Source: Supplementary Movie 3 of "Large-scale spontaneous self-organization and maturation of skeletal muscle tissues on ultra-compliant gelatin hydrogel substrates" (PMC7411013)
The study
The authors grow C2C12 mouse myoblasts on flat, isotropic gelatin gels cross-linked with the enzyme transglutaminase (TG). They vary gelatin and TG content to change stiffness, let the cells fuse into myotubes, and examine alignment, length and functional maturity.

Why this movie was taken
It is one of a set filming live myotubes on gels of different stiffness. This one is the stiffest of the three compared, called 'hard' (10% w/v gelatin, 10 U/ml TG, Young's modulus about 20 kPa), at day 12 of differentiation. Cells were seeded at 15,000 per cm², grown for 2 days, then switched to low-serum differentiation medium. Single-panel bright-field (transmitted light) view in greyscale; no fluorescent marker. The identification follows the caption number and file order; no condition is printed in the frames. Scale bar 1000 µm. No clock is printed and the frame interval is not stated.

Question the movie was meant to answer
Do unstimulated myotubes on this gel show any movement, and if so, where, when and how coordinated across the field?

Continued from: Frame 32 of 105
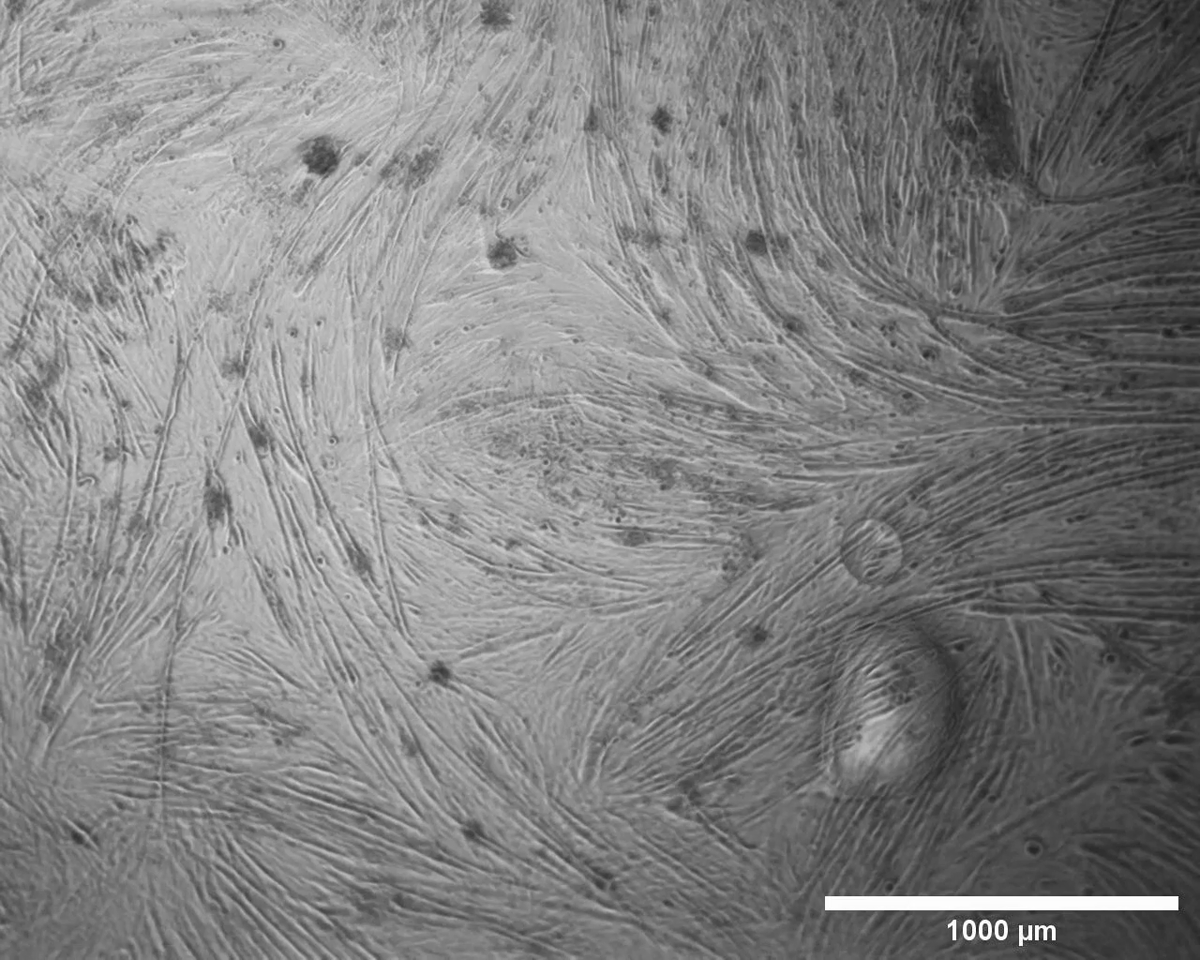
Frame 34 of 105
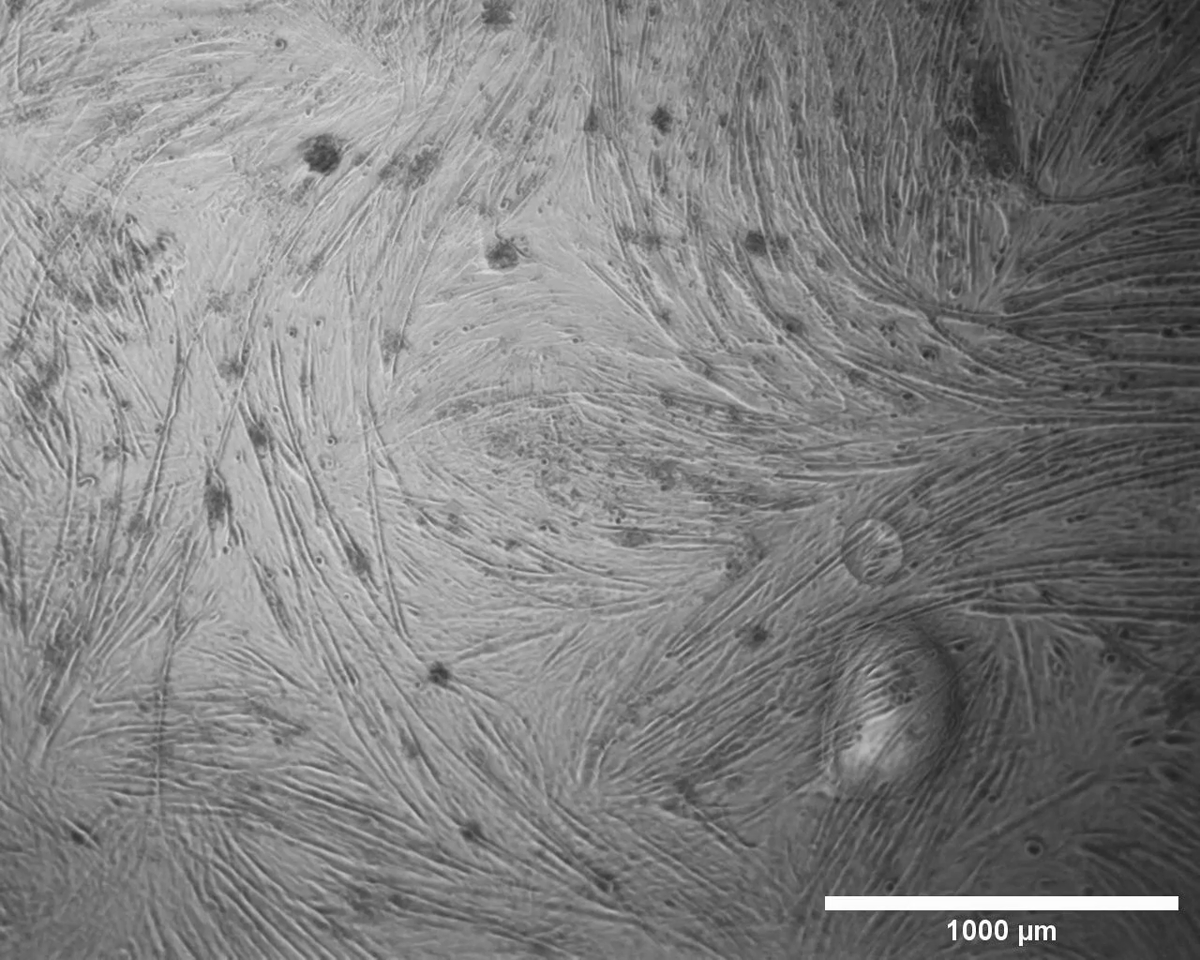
Most of the myotube sheet relaxes, but the far part of the common tract acts later. By frame 33 the swirl has recovered all but about 4 µm of its shortening, while tract cells beyond the junction have moved farther away from the swirl, to nearly 3 µm from rest. They return by frame 34, when the rest of the sheet is also relaxed.

The tract moves away from the swirl just as the swirl lets go, too late to be simply dragged along by it. It is therefore probably pulled by a later contraction of myotubes farther along the tract, so the beat reaches this end after the swirl. On the sparser side, the long, isolated process moves about 8 µm back and the large dark clump about 6 µm, completing a full shortening and relaxation that started at frame 31.

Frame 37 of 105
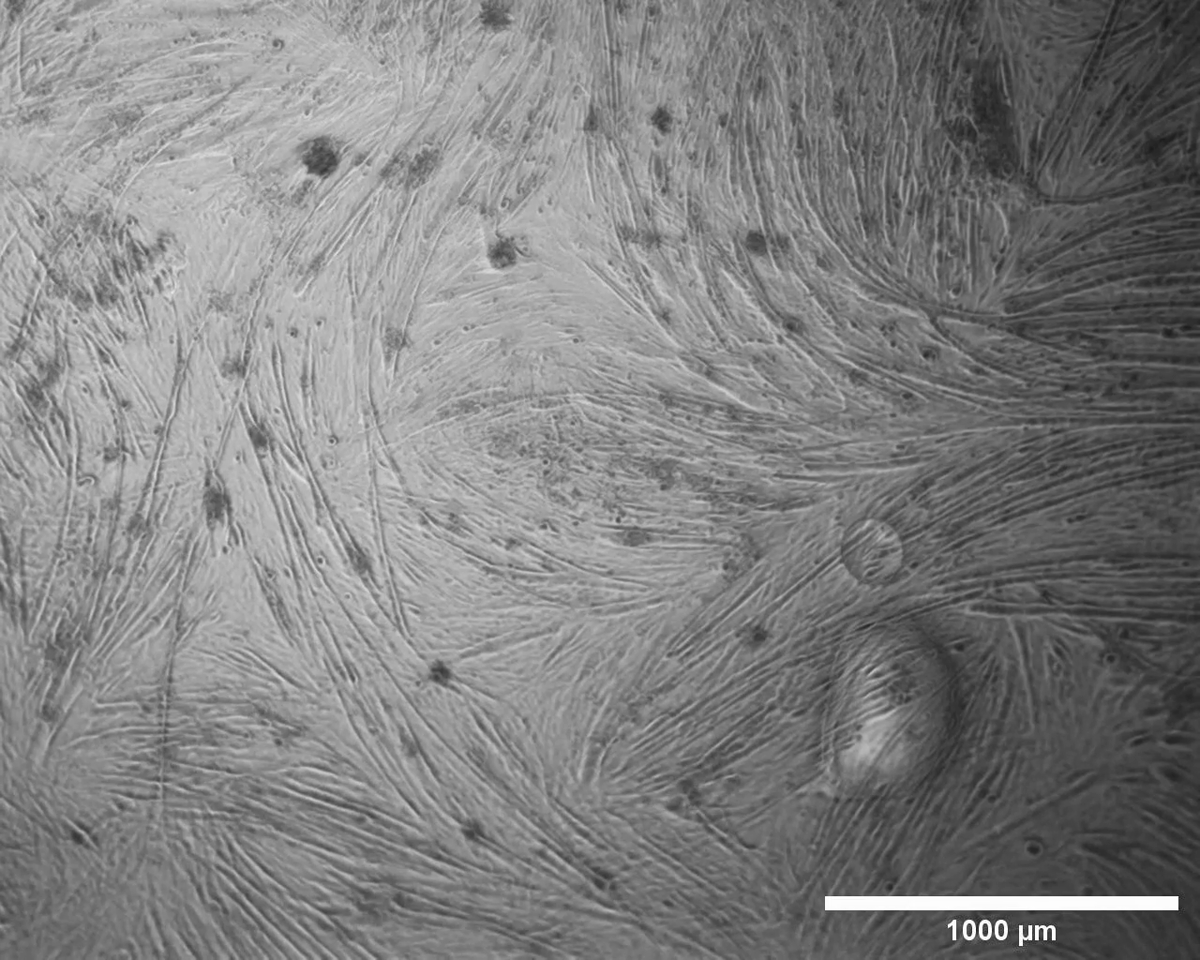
The myotube sheet rests at frame 35 and then contracts, reaching strong shortening at frames 36-37. The long, isolated process ends about 10 µm nearer the dense bundles, the large dark clump about 9 µm from rest the other way, and the free myotube end beside the swirl about 6-7 µm toward the swirl. The swirl is shortened by about 12 µm in both frames.

The far common tract again shows its own timing: it is tugged about 1 µm toward the swirl at frame 36, then moves nearly 3 µm the other way by frame 37. Early loading followed by its own pull fits a contraction arriving there late. The sheet had fully relaxed beforehand, so each beat starts from rest, and frame 34 showed the relaxed state. Over most of the sparser side the cells act as one group, while the outer curved bundles remain nearly still.

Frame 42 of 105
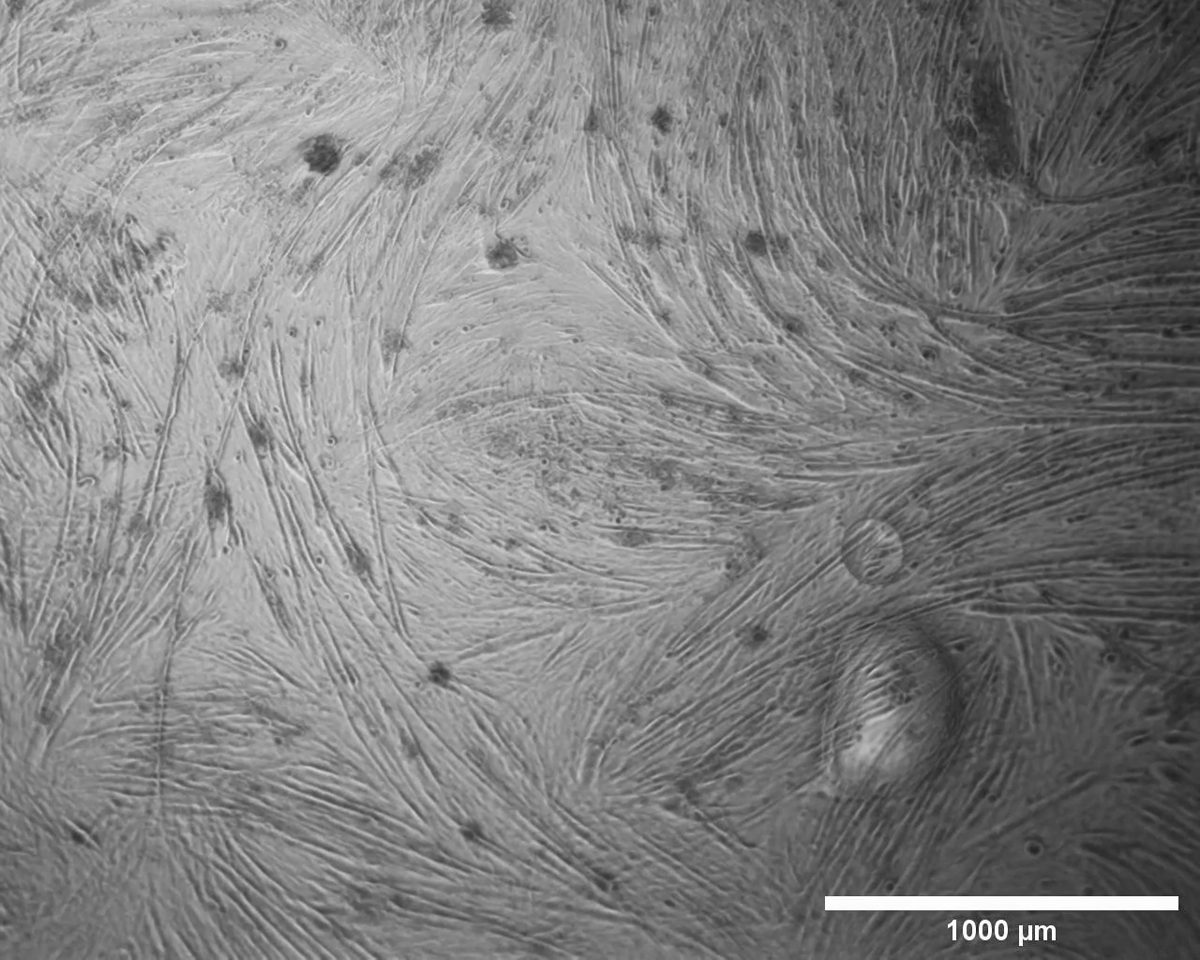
The myotube sheet relaxes by frame 39, contracts again at frames 40-41, and is nearly relaxed at frame 42. The second beat moves the large dark clump about 7 µm and shortens the swirl by about 13 µm, then both recover, leaving the long, isolated process within 2 µm of rest.

Frame 40 catches a spatial order: cells around the large dark clump are already at about four-fifths of their full movement, those around the isolated process at little more than half, and the far tract is still being tugged toward the swirl. The far tract then reverses at frame 41 and is still displaced by over 2 µm at frame 42, when the swirl has almost recovered. The beat thus starts near the clump and finishes in the tract. Spreading excitation is the simplest explanation, though the route between separate myotubes cannot be seen.

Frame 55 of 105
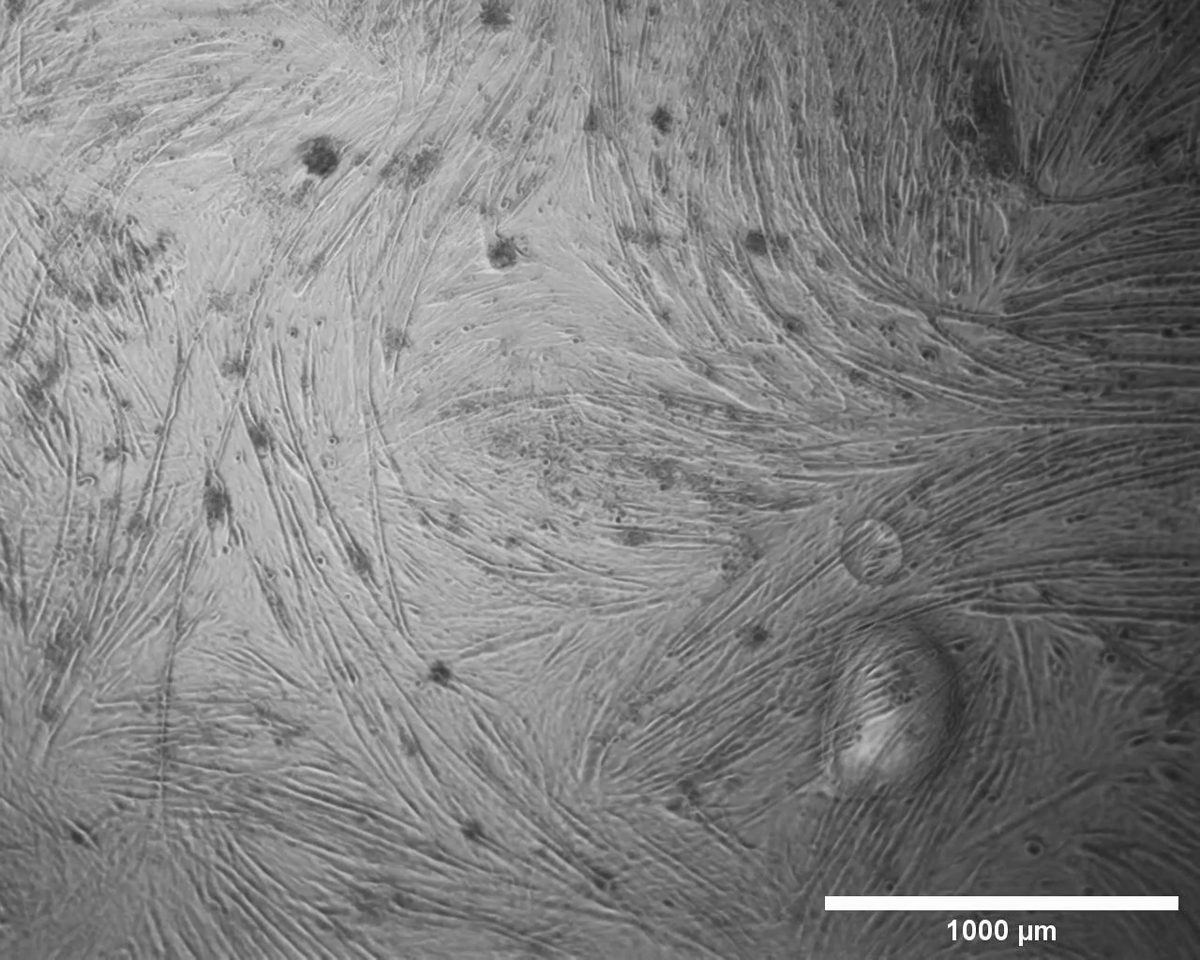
The sheet contracts four more times, at frames 43-44, 47-48, 52 and 55, and frame 55 catches it shortened. Each beat shortens the swirl by about 13-16 µm, and in frame 55 the large dark clump and the long, isolated process are about 9 µm from rest. The gaps of three to five frames keep the rhythm irregular.

The beat at frames 43-44 does not reach the far common tract. The swirl shortens fully and pulls the tract about 1 µm toward itself, but the usual 3 µm movement the other way never follows; it returns with the next beat, at frame 48. The far tract's motion is thus not a passive echo of the swirl. It is probably a separate contraction triggered across the junction, and this trigger came only three frames after the previous one, perhaps before those myotubes were excitable again. In coupled or branching cultured myotubes, action potentials can likewise fail to propagate (PMC5095645).

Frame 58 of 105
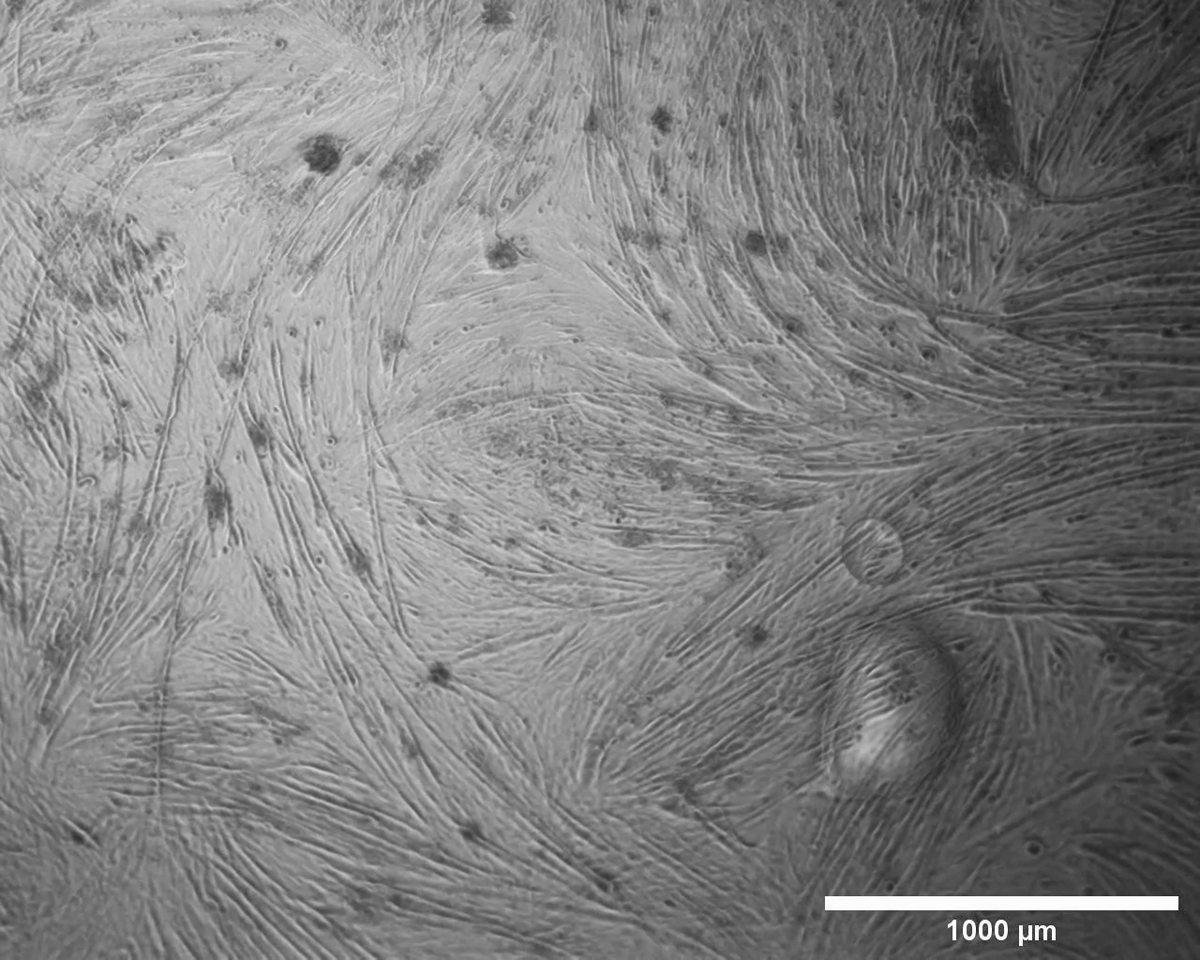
The myotube sheet relaxes after the contraction at frame 55 and comes to rest by frame 58. The long, isolated process moves about 8 µm back, away from the dense bundles, the large dark clump returns by about 8 µm, and the swirl regains its full length from about 16 µm of shortening.

The far tract moves about 3 µm away from the swirl at frame 56, while the swirl is already halfway recovered, so the beat that skipped it at frame 44 reaches it this time. Cells around the isolated process also hold their displacement longer than the swirl. Such staggered recovery follows from staggered activation and probably from unequal loads on different bundles. Elastic recoil of the gel and neighbouring cells resets the sheet for the next beat.

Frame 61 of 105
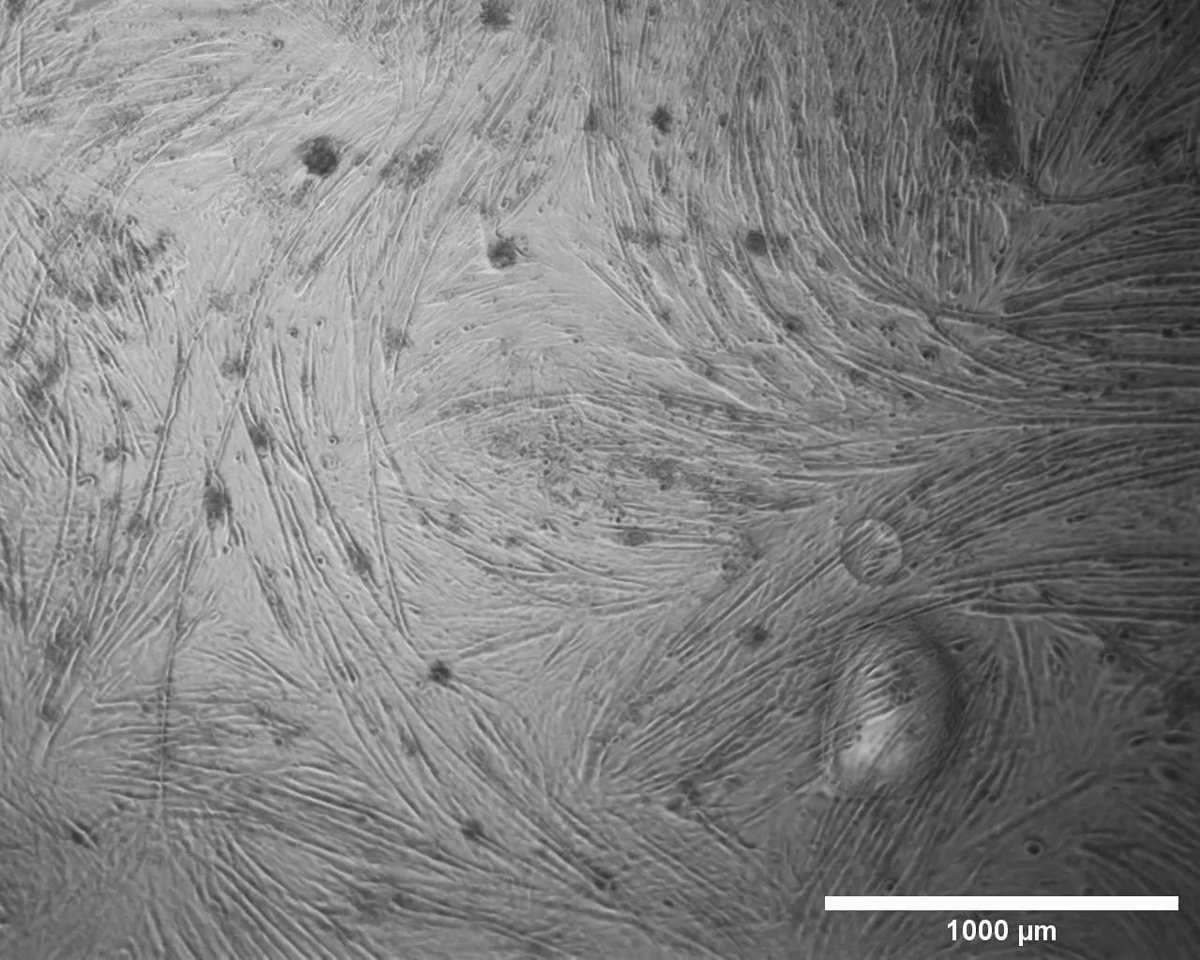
The myotube sheet rests through frame 60 and then contracts within a single step. By frame 61 the swirl is about 16 µm shorter, the long, isolated process lies about 9 µm nearer the dense bundles, and the large dark clump is about 9 µm from rest the other way. The free myotube end beside the swirl is pulled about 6 µm.

At frames 59 and 60 nothing moved beyond a fraction of a micrometre, so this abrupt, large displacement stands clear of jitter. The pause is longer than most, as if the pacemaking myotubes took longer to reach threshold. Fast onset over most of the sparser side suggests shared excitation, since a purely mechanical relay from one myotube should weaken with distance. The far tract has hardly moved yet, in keeping with its usual delay.

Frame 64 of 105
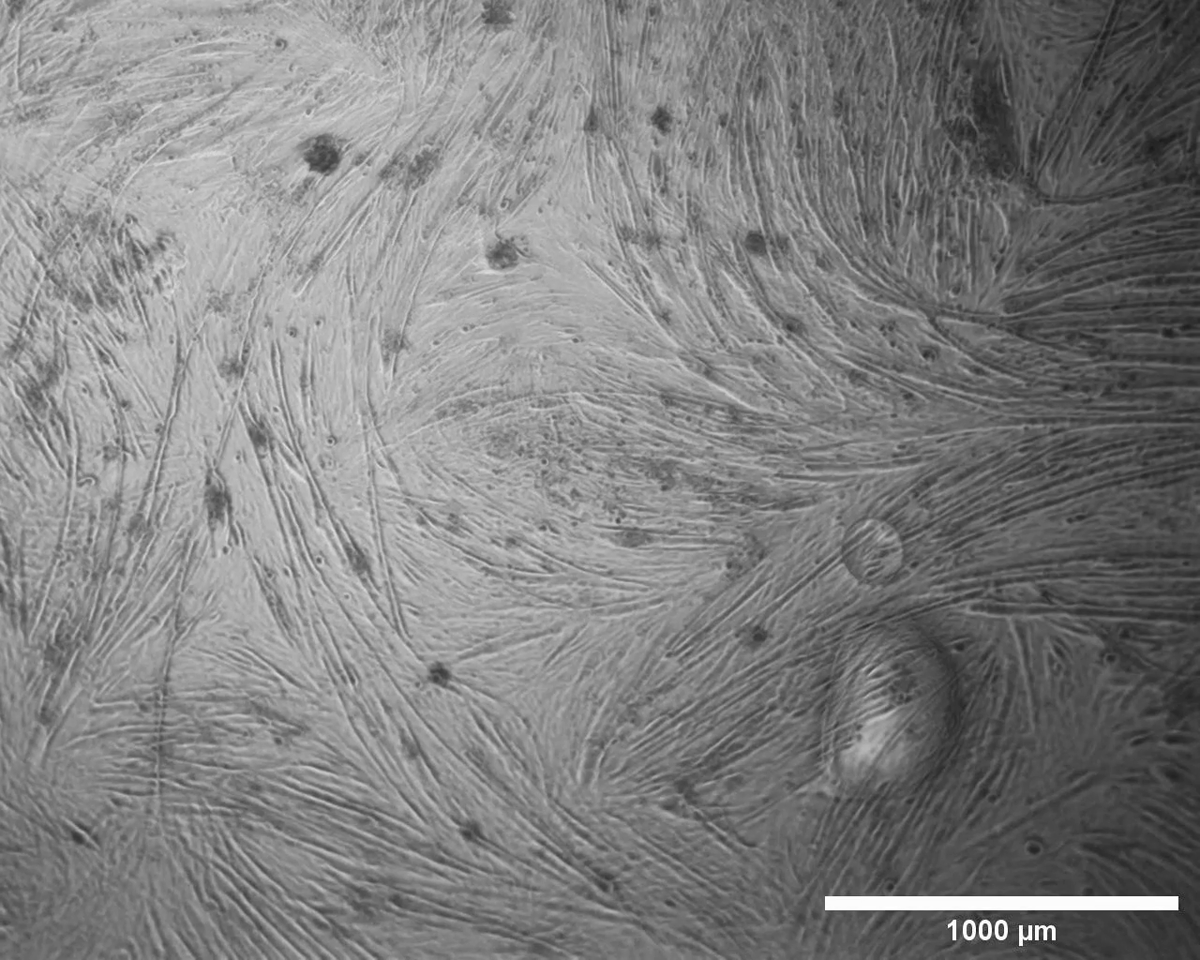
The myotube sheet relaxes after the contraction at frame 61. The long, isolated process moves about 9 µm back, away from the dense bundles, the large dark clump returns by about 8-9 µm, and the swirl recovers nearly all its shortening, mostly by frame 63.

The far tract again peaks at frame 62, one frame after the swirl, and then relaxes. Recovery spreads over two to three frames although shortening took only one, so relaxation is the slower half of the twitch, as expected if calcium removal and cross-bridge detachment limit it. All the displaced cells return to within about a micrometre of rest, which shows that adhesion to the gel survives repeated loading. The curved bundles farthest from the swirl stay almost motionless.

